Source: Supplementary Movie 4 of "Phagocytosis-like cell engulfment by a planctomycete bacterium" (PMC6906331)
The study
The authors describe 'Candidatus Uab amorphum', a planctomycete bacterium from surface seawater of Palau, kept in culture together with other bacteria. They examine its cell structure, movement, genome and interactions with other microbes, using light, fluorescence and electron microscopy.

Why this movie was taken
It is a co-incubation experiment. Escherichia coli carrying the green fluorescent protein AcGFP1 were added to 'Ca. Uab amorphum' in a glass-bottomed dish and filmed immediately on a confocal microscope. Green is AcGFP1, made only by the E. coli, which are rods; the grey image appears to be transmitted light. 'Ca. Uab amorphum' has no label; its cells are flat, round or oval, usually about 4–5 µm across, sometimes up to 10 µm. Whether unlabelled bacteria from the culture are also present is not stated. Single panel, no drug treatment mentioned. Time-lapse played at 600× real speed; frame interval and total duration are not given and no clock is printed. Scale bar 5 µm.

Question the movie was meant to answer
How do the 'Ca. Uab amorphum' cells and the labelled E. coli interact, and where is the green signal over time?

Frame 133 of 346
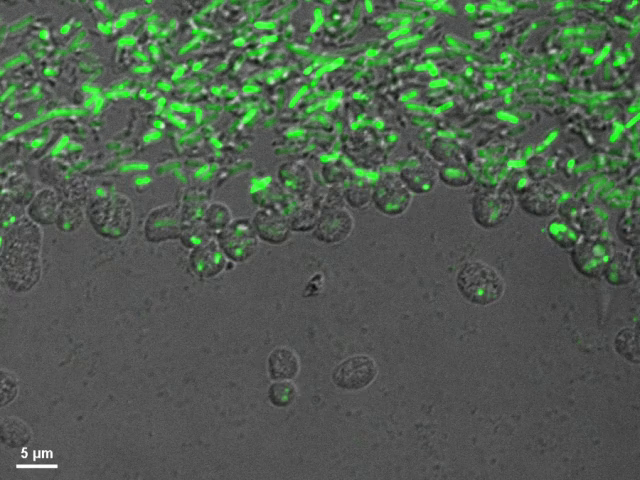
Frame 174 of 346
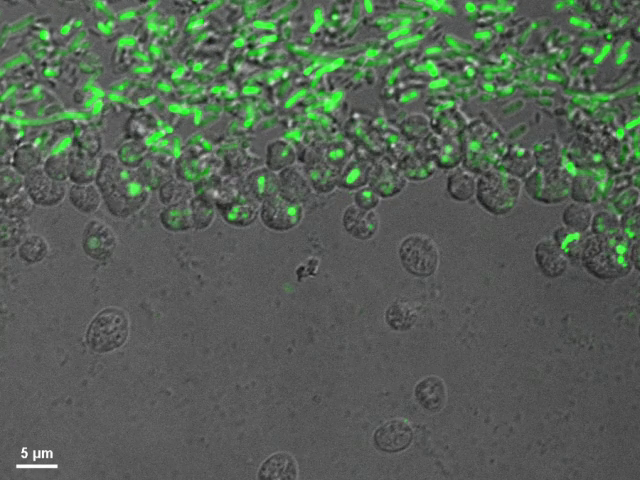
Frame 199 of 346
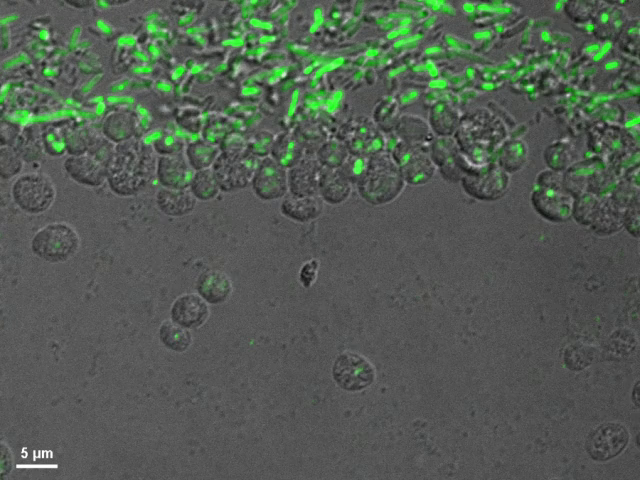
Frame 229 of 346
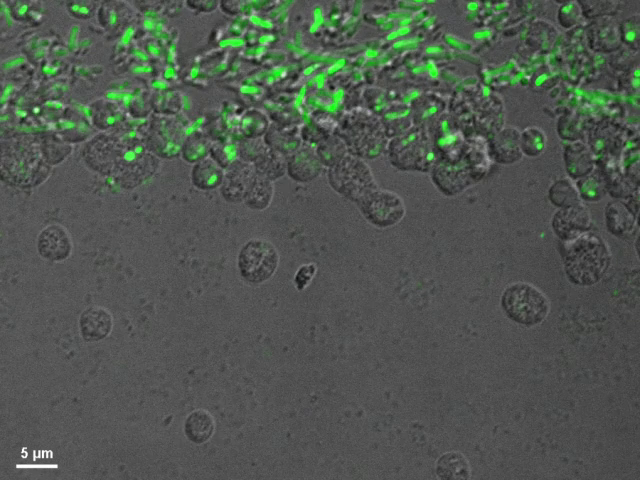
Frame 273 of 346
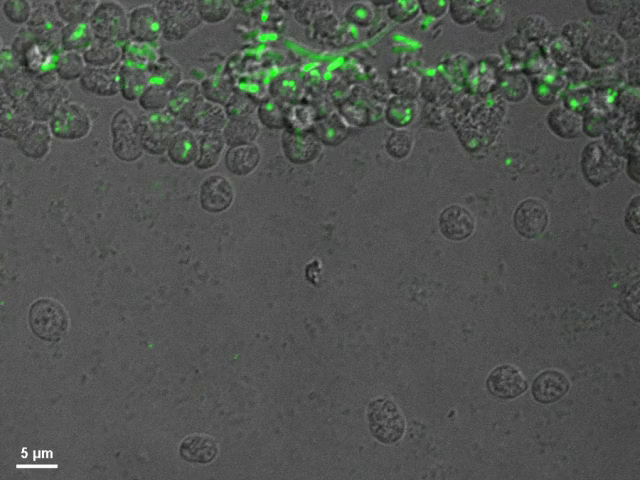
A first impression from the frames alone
Prey become bright spheres before losing signal, suggesting the wall fails before the inner membrane. Frames: internal rods shorten to ellipsoids and then spheres within a few frames while staying bright. The notes' sizes (rod about 2.5 by 0.9 µm, sphere about 1.2-1.4 µm) give roughly similar volumes, so this looks like shape relaxation of one prey cell. Established: E. coli rounds up when peptidoglycan is cut and osmotic conditions are permissive. Inference: the compartment has peptidoglycan-cutting activity, is osmotically supportive, and breaks the prey down in order, wall first and cytoplasm later.

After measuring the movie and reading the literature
Swallowed rod bacteria round into globules
In four of five swallowed E. coli that could be followed, the green rod became one or more round globules inside the predatory bacterium, which fits loss of the stiff cell wall, but the paper already reports the globules and neither wall nor membrane was labelled.

'Candidatus Uab amorphum' is a bacterium that swallows other bacteria. The first reader saw swallowed green E. coli turn from rods to bright spheres before going dark, and proposed that the prey wall fails before the inner membrane. That order could not be tested here: nothing marks the wall, periplasm or membrane.

The shape change is real in the prey I could follow. Of five followed prey, four went from rod to globule and one was a rod seen end-on. In an isolated predator, a rod of about 2.1 x 0.87 µm (frames 304-305) bends at 306-307 and becomes a round body of up to 1.2-1.5 µm with smaller satellites, still lit when it leaves at 322. In a second predator, two rods round up at 223-226, gain small neighbours, and fade by about 237-241. These two are the only tracks followed to loss. A fourth prey shortens at 153-161.

Three of four globules are clearly wider than their rod, which rotation cannot produce; the other is only slightly wider. The fifth prey, round at 155-160 and a rod at 162-164, shows that end-on views do occur.

Some measurements do not help. Front blobs are rounder than lawn blobs (median aspect ratio 1.28 against 1.74), but round blobs have the same median width in both places; only the tail above 1.2 µm differs, 15% against 5%. Green was roughly kept in the isolated cell but fell per blob in the pair.

Wall weakening is the best explanation (about 75%, inferred). The paper predicts an extracellular peptidoglycan amidase and draws it acting on prey, and its micrographs show compact prey cytoplasm in a loosened envelope. An intact inner membrane does not follow: in serum-treated E. coli, membrane damage came before rounding, and the predator's vacuole could hold the protein.

The source paper already reports the observation. Rod-shaped signals separated into globules that disappeared without diffusing, and Fig. 1j-o shows a rod at 9 min, globules at 15 and 24 min, and nothing at 36 min. Rounding of E. coli by wall enzymes is known from Bdellovibrio and lysozyme. The other three movies have no labelled prey.

What is left as new is small: globule sizes, one bent rod, and an untested proposal about order. Labelled wall, periplasm and cytoplasm with a membrane-impermeant dye would settle it. I score this low.

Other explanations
1. End-on rods. For: 1 of 5 followed prey (155-160 round at 0.8-0.9 µm, then 1.6 x 0.85 µm rod at 162-164), and front round blobs share the lawn's median width, so it may account for an unknown share of the population. Against, for the followed rods: 3 of 4 globules are clearly wider than their rod. About 5% as the explanation of the 4 tracks.

2. Several prey overlapping or a dividing pair. For: crowded predators; two segments at frame 302. Against: two separate rods visible in the pair at 220. About 10%.

3. Prey membrane already broken, GFP held by vesicles or the predator's vacuole. For: vesicles in Fig. 3h, satellites, per-blob green fall in the pair. Against: Fig. 3g. Not separable; 40% for late globules, and compatible with wall loss.

4. Squeezing or folding by the compartment. For: bent rod at 306-307 (1 of 4). Against: a turgid walled rod should resist (inference). 15% as main cause.

5. Plasmolysis in saline medium or GFP condensation. Against: lawn rods keep shape in the same medium; 3 of 4 globules are wider than the rod. 5-10%.

6. Saturation, display or focus. Similar saturated fractions in rods and round blobs. Under 5% for shape; it does limit brightness and volume claims.

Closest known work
Nearest: PMC6906331 (opened), the source: same event, rod to globules to loss. Left as new: only sizes, one bent rod and an untested proposal about order.
PMC7886145 (passages read): E. coli with periplasmic mCherry and cytoplasmic GFP go from rod to sphere when lysozyme reaches the wall, and become non-rod inside neutrophils. Same shape change and wall cause; differs in host, and inner-membrane damage came before rounding there.
PMC3276566 (passages read): Bdellovibrio endopeptidases round E. coli prey; Bd3459 expressed in E. coli makes spheroplasts. Same wall-driven rounding by a bacterial predator; differs because the predator is inside the prey.
PMC11481906 (passages read): second Uabimicrobium, confirms engulfment; no prey rounding in the passages read.
PMC12633225 (passages read): cites the species; no prey-shape data in those passages.
PMC10127604 (search abstract only): a Bdellovibrio transglycosylase affects rounded prey shape.
PMC12407437 (search abstract only): coccoid E. coli inside human cells, arising by division rather than digestion.

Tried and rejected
End-on rods as the whole answer: rejected for 3 of 4 tracks by width, confirmed for 1 further prey, left open for most small round front blobs.
Population width as support: fails at the median and above 1.1 µm; only the >1.2 µm tail differs.
Conserved green as general support: holds in the isolated cell, not per blob in the pair.
Volume conservation as proof: rejected, saturation and blur too large.
GFP retention as proof of an intact inner membrane: rejected (and the surrounding vacuole).
Minutes per frame: not given and not matched to Fig. 1, so only frames are reported.
Loss of the 106-129 sphere: abrupt, focus not excluded; not counted.
Cell at 139-157: sphere seen but its parent rod not followed; not counted.

